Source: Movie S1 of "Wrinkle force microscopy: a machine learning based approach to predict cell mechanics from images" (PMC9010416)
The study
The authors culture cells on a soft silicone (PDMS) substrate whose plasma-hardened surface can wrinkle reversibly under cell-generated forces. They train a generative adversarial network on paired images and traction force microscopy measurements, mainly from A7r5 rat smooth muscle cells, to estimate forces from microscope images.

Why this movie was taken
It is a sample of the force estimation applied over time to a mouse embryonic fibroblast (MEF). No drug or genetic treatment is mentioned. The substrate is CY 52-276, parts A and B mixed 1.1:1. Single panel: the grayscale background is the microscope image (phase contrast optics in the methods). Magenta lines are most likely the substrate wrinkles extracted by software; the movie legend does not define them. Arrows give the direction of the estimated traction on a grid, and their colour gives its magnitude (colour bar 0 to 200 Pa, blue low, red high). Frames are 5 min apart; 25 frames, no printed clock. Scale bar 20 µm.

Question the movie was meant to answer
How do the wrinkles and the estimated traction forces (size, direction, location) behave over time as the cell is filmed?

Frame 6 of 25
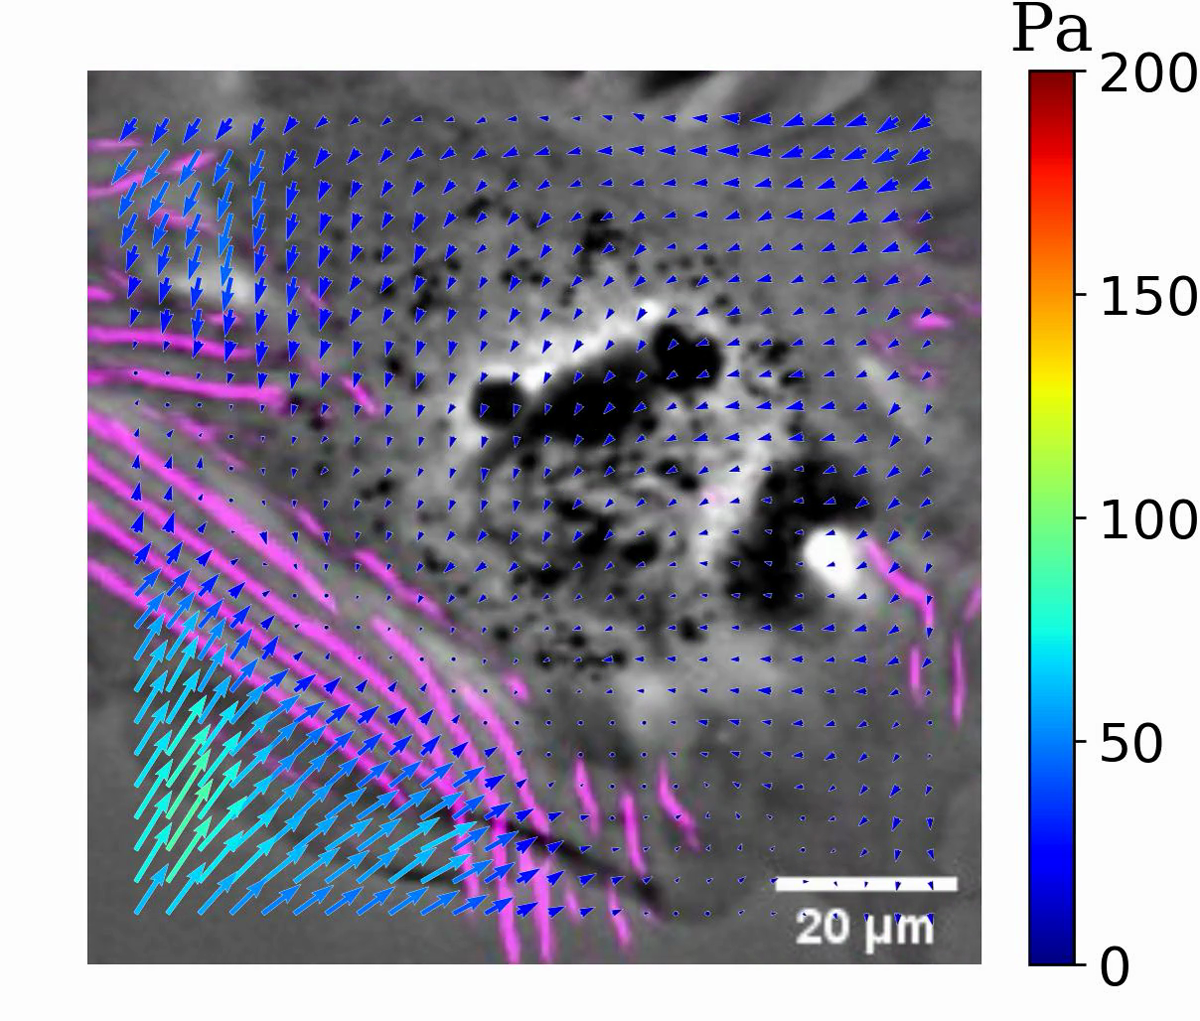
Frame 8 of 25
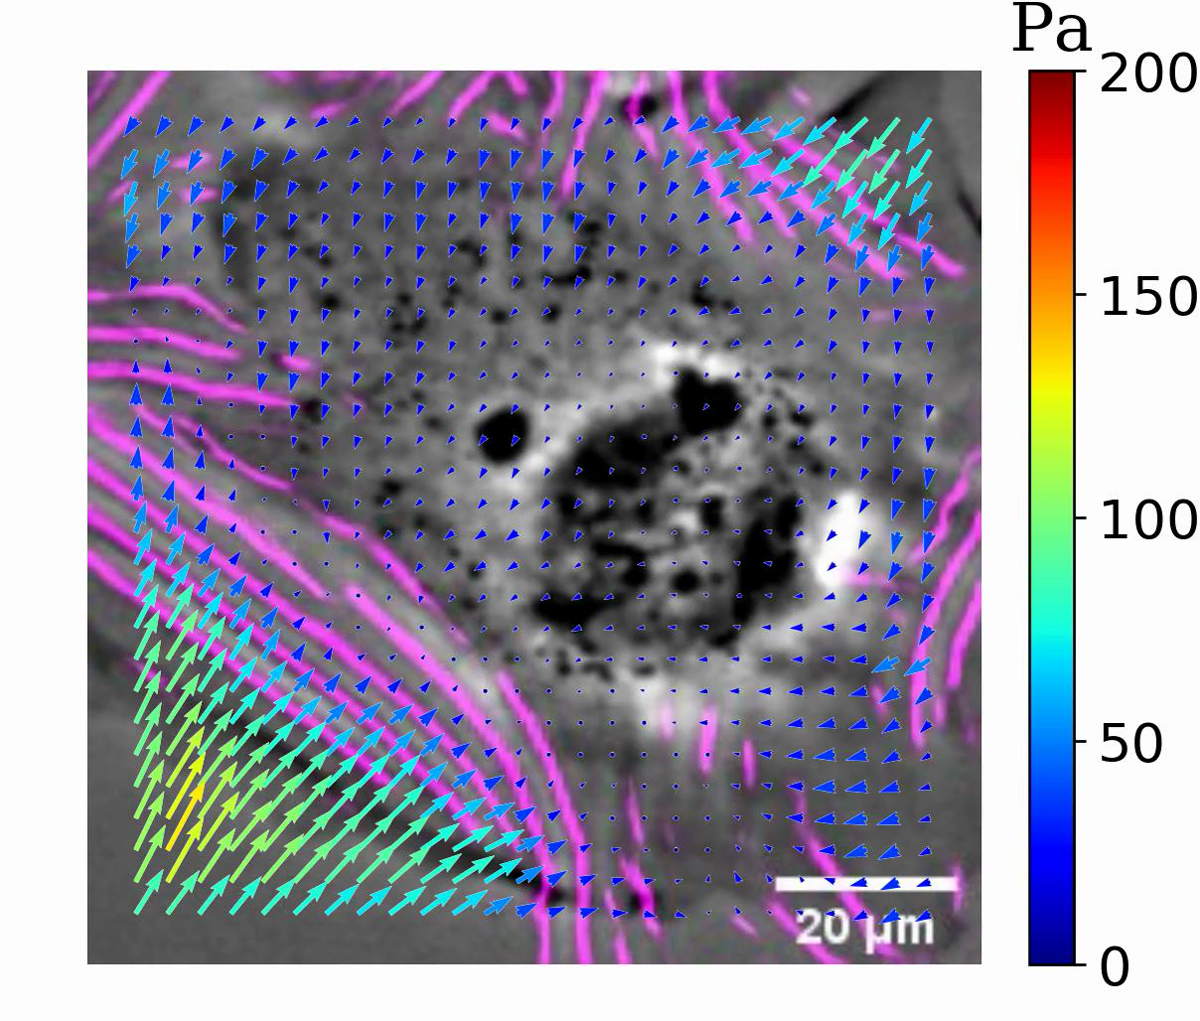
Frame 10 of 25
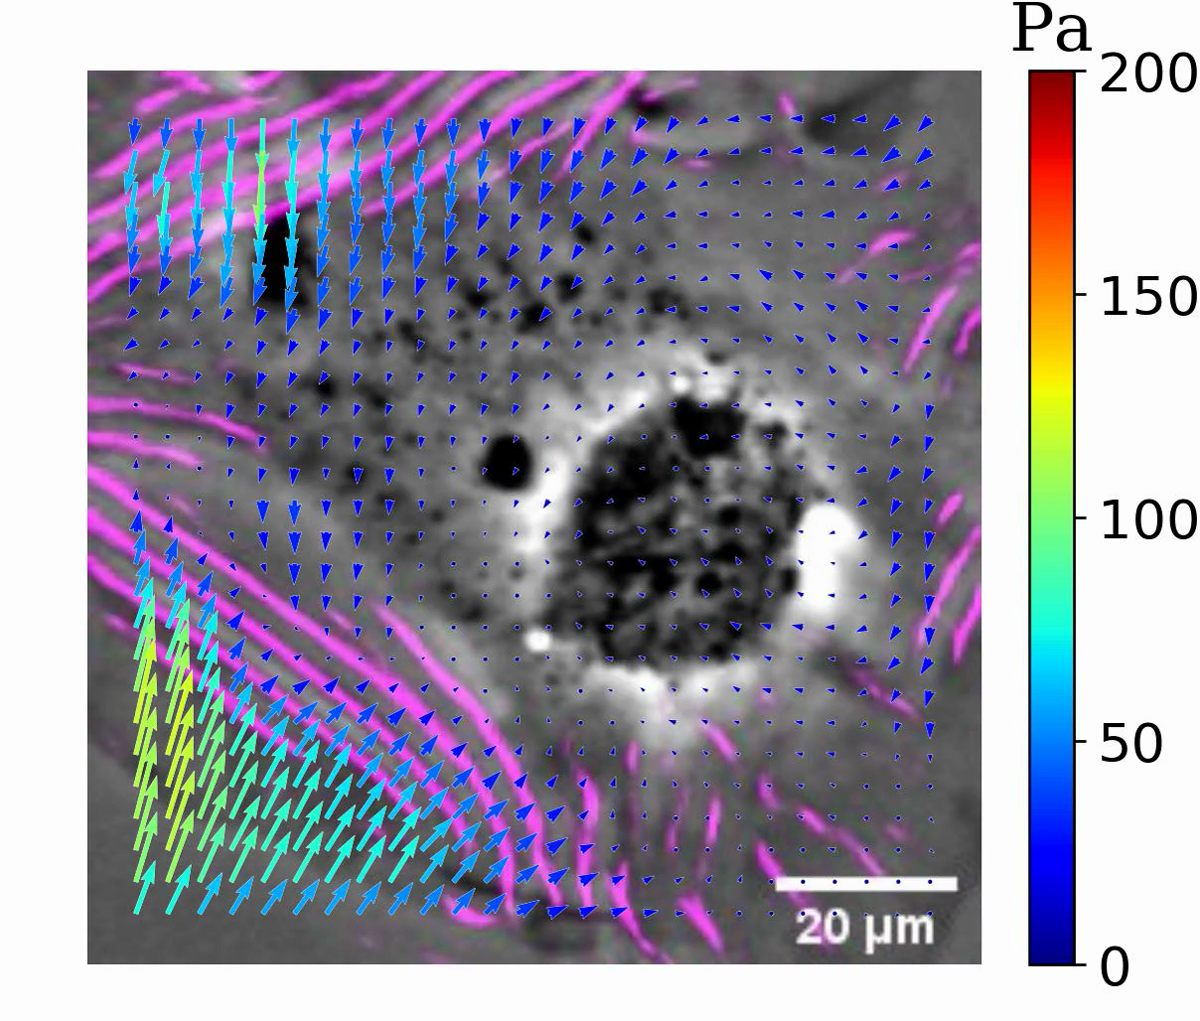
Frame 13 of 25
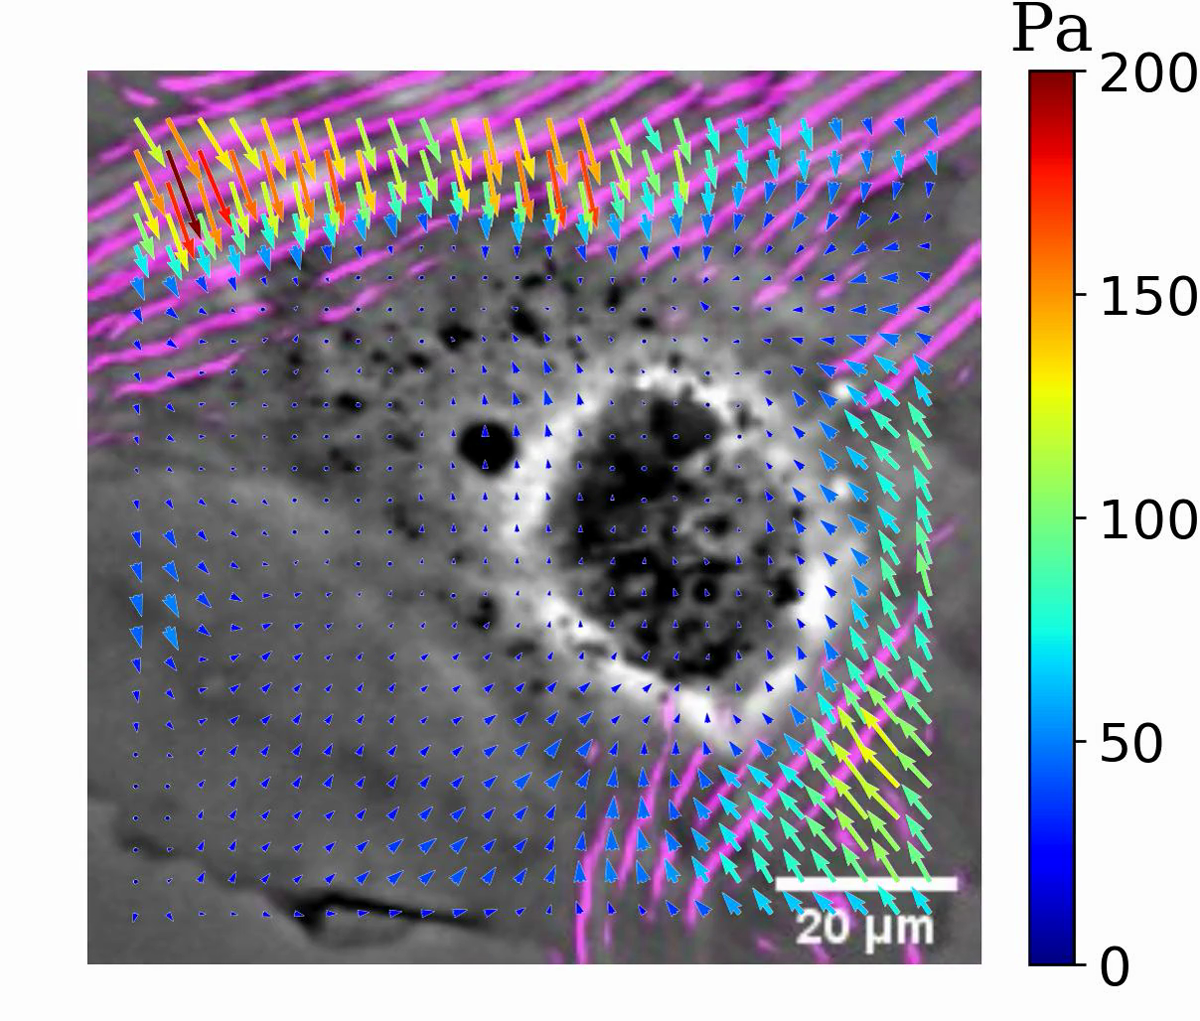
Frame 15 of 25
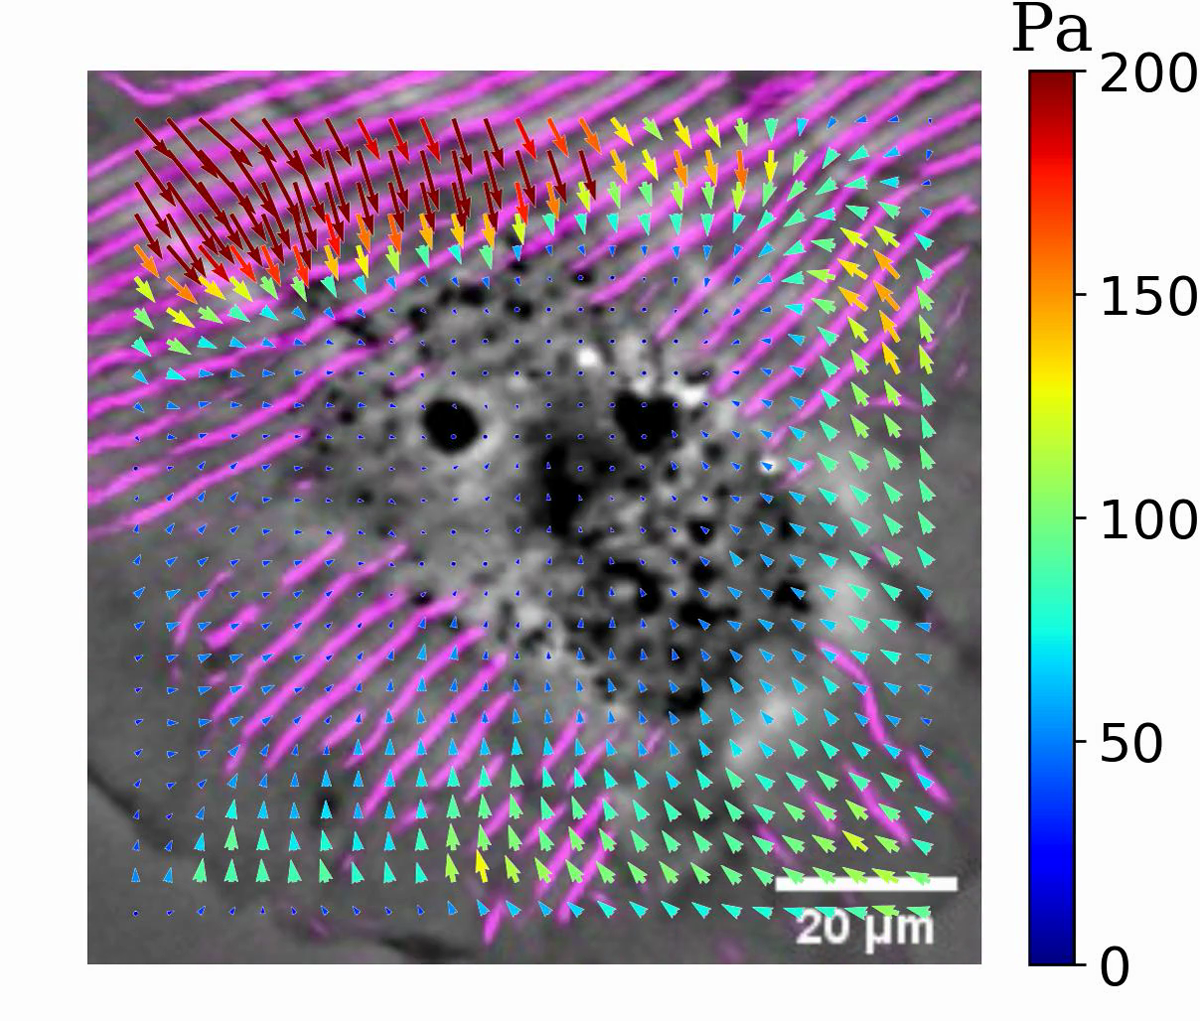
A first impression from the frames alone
The anchor loses all its folds within about 5 min while the lamella stays spread and its edge moves outward. Frames: estimated traction at this flank goes from about 120 Pa (frame 11) to the 200 Pa ceiling (frame 12). By frame 13 no marked folds remain there and traction is about 50 Pa or less. The dark edge line lies several micrometres farther out than before, and the lamella behind it stays spread. Established: simple loss of peripheral adhesions usually lets an edge retract. Inference: tension was probably lost inside the cell (stress-fibre failure, local myosin shutdown or inner-adhesion slippage) while the outermost adhesions held. Passive unfolding of the compressed skin could carry the edge outward without any protrusion.

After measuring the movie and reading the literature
Cell edge spreads as folds fade, then turn
On one side of a single fibroblast, the folds it had pulled into a soft surface faded over about 20 minutes while the cell edge crept outward, and about 10 minutes later new folds lay under the same sheet at nearly a right angle to the old ones.

What cannot be tested comes first. This is one flank of one cell, at 5-min steps, without labels or beads, so the cause of the event cannot be established.

The fibroblast's lower-left side starts as a concave flank with long folds beside it. The first reader saw the folds vanish while the sheet stayed spread and its edge went outward, and proposed that tension failed inside the cell while outer adhesions held.

The disappearance is real. Marked folds fall to zero at frame 13, and the contrast-stretched background shows none. A vesicle can be followed through, so this is not a splice. But "within 5 min" describes only the last step: fold length runs 322, 292, 273, 235, 146, 0 µm over frames 8-13. Estimated traction touches the 200 Pa ceiling in frame 12 only near the image margin, where the authors report large errors; the regional median goes from 89 to 96 Pa, then 26.

The edge does move outward, by roughly 10 µm in all, and the step accompanying final fold loss is about 0-4 µm. On 2 of 4 profiles the advance has begun by frame 10-11; on one it starts at 11-12; one is ambiguous (read by eye). A cruder read-out puts its largest jump at 11-12, but the dark arc it follows in frame 11 is partly inside the sheet.

About ten minutes after the empty frame, new folds cover the same patch at +46 degrees, against -41 before. The surface was intact and again loaded along a new axis. I infer an ordinary turn, this side becoming a protruding lamella while pull shifts elsewhere. Folds at the top doubled over frames 11-13, although they had been rising since frame 8.

Some measurements go against that. Estimated traction in the flank rose slightly while folds shortened, then fell in one step, which fits a sudden release. Top traction dipped rather than rose at 12-13, and lower-right folds dipped at 11-12. A break confined to the final step, or passive recoil, therefore remains possible; Fig. 2 shows displacements of several µm.

Fold loss of some kind recurs in 3 of 3 other movies, but none clearly shows an advancing sheet. The source passages and figures I opened do not describe the event. Low-force protrusion and relaxation within minutes are known. What is left as new is the change of fold direction under one sheet, seen once.

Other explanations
1. Internal tension failure with outer adhesions holding (first reader's reading; stress-fibre break, local myosin shutdown or inner-adhesion slip), about 20%. FOR: final 146-to-0 µm step and one-step traction drop (96 to 26 Pa) with no retraction. AGAINST: folds decline from 15-20 min earlier, edge moves before the complete loss, the patch refolds within 10 min. Untested.
2. Mainly passive unfolding carrying the edge, about 13%. FOR: displacement scale of several µm; the 12-13 step is only 0-4 µm. AGAINST: total advance near 10 µm, much of it while folds were marked. Untested without beads.
3. Loss or slip of an off-screen or lower-right anchor of the concave edge, about 10%. FOR: folds shorten from the right end, where vertical folds also thin out in frame 12. AGAINST: no retraction seen; anchors lie partly outside the crop.
4. Segmentation, focus or frame artefact, about 2%. AGAINST: folds absent in the raw background, vesicle continuous. The frame-12 traction peak alone may well be a margin artefact.

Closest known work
Nearest opened: PMC2581916 (abstract and introduction passages): fibroblast spreading has continuous protrusion with very low traction, then a contractile, high-force phase. Same: outward edge with low force, then contraction. Differs: first spreading, not a flank that was already pulling. Left as new: only the roughly 90-deg change of fold direction under one spread sheet in one cell.
PMC9010416 (opened): source; force perpendicular to wrinkles, wrinkle length scaling with traction; no such event in passages read.
PMC8942371 (opened, passages): Rac1, RhoA and traction aligned to edge events. Same: local edge-force coupling. Differs: ±2 min, 1-10 µm depth, no fold switch.
PMC5309899 (opened, passages): light-driven removal of a RhoA activator lowers traction to a plateau in about 5 min, with loss of stress fibres and fewer focal adhesions. Same: fast reversible relaxation. Differs: induced, epithelial.
PMC13192779 (opened, passages, preprint): fibroblasts switch whole-cell force states. Differs: hours, not a flank.
PMC4766498 (search only): drug pulses lowering contractility among treatments used to move fibroblast edges.
PMC6396918 (search only): keratocyte traction axes turn before the cell turns; differs in cell type and collision context.

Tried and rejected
Automatic darkest-pixel edge tracking by column and along normals was erratic because arrows and folds mask the edge; on some lines it even reads inward steps (for example 21.2 then 14.7 µm, frames 10-11, line 0; near 17 µm in frames 14-16, line 2). I read the profile images by eye, which is subjective. A minimum-intensity vesicle tracker jumped between blobs and was replaced by template matching. Splice, whole-frame jump and segmentation failure were checked and rejected. Substrate drift could not be checked. Positive control for the fold-loss detector: it recovers the visible S3 4-5 collapse (339 to 2 µm).

